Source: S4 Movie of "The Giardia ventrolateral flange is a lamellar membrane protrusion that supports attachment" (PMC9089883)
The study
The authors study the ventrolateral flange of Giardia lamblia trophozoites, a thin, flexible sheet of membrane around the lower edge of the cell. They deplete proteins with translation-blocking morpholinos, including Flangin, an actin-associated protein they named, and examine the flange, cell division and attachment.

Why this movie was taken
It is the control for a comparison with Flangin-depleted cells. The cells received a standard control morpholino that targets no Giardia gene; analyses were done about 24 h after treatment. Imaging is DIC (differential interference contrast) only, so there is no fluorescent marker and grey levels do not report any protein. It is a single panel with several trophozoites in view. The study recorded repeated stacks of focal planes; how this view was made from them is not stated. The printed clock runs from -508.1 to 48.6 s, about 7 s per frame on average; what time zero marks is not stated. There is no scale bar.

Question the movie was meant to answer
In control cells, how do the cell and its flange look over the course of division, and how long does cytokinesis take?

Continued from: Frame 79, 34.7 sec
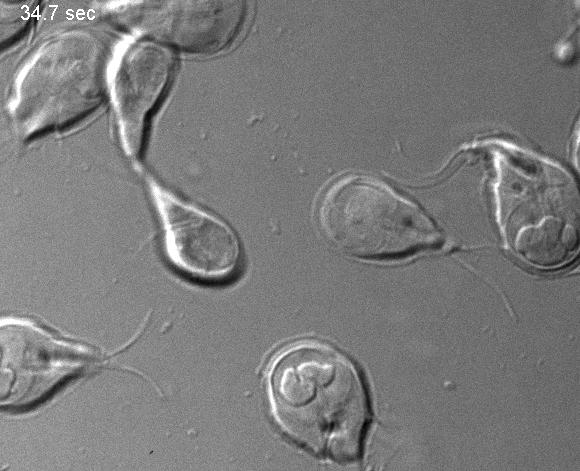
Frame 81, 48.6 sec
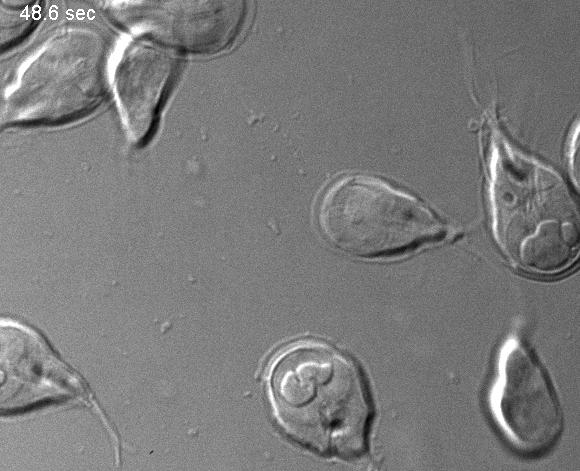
Cytokinesis finishes: the bridge between the daughters is gone by 41.7 s. At that point only faint, parallel strands trail from the lower daughter's tail toward its sister. They are probably flagella, though a residual membrane thread is possible. Counting from furrow appearance, division took about 21 to 35 s, or at most about 42 s if a thread lasted until just before 48.6 s.

The daughters then behave differently. One stays wedged among its neighbours, its drawn-out tail shortening as tension is released. The other moves away rounded end first, and is probably the cell now beyond the two-lobed one. That run, with trailing flagella, supports flagellar propulsion helping to pull the daughters apart, although abscission itself is not resolved. Its blurred tail suggests swimming above the surface.

Neither daughter shows a traceable flange, whereas attached neighbours keep theirs; tilt and thickness could hide it. The top cell swings its tail round, and the two-lobed cell remains undivided.

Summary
*Giardia* trophozoites grip a surface with a microtubule-based ventral disc, swim with eight flagella, and carry a flexible flange around the ventral edge. They lack myosin, and earlier work indicates that they divide using flagellar forces and membrane delivery instead of a contractile ring.

From -508.1 s to about 7 s no cell cleaved. Attached cells flexed their tails and pivoted, probably on gripping discs, while others swam through. In one broad cell the internal oval stayed closed through several turns, became notched by -69.7 s, and was open by -55.8 s as a curled loop and a separate arc. At 6.9 s two sets of arcs lay side by side, probably daughter discs. An anterior cleft appeared by 13.8 s and deepened toward the tail by 20.8 s. The daughters swung tail to tail, joined by a thin bridge at 34.7 s that was gone by 41.7 s. One daughter remained among its neighbours; the other apparently swam away. The two-lobed cell, an early candidate, never divided.

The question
The movie answers partly. Cytokinesis timing is fairly clear for one cell: the furrow appeared between 6.9 and 13.8 s and the bridge was lost between 34.7 and 41.7 s, giving about 21 to 35 s, or at most about 42 s if a fine thread persisted. The study's companion DIC movie of division (S2) marks the start before any cleft is visible and completion at 48 s. If zero on this clock marks onset in the same way, which is a guess, division took about 35 to 42 s. Abscission itself is not resolved, and one division cannot give a typical value.

The flange answer is weaker. Attached, undivided cells keep an anterior rim. The divider keeps much of its rim through 6.9 s, and part of it, including outside the new notch, at 13.8 s. From 20.8 s no complete flange can be traced around the daughters. Retraction during cleavage would fit S2, where the dividing cell shows little rim and an attached daughter regains one over the following minutes. Here tilt, thickness or focus could also hide it, so loss is not shown.

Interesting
1. Tail bending preceded body rotation in some pivots (-222.8 to -188.0 s; -111.4 to -97.5 s). Attached cells may steer by tail torque on a disc that grips yet swivels. Confidence is moderate. Fast imaging of disc and axoneme markers, with flagella impaired, would test this.

2. The divider's oval opened in steps, from a notch at -69.7 s to separate loop and arc by -55.8 s, more than a minute before furrowing. Opening of the parental disc could release the cell for cleavage; earlier work finds that the disc is dismantled in mitosis and rebuilt in the daughters (PMC8986099). Confidence is moderate that the form changed, lower that this was the disc itself. Live imaging of a tagged disc protein, with surface contact measured by interference reflection, would test it.

3. Lobed outlines persisted in the two-lobed cell for over nine minutes without division, and a scalloped version appeared in the top cell. Round or lobed outlines also lie inside the discs of many undivided cells in the study's other DIC movies, so they are probably the disc's bare area, which is known to protrude (PMC8986099), and not a division stage. Persistence is certain, identity is not. Nuclear, membrane and disc markers, with longer tracking, would identify them.

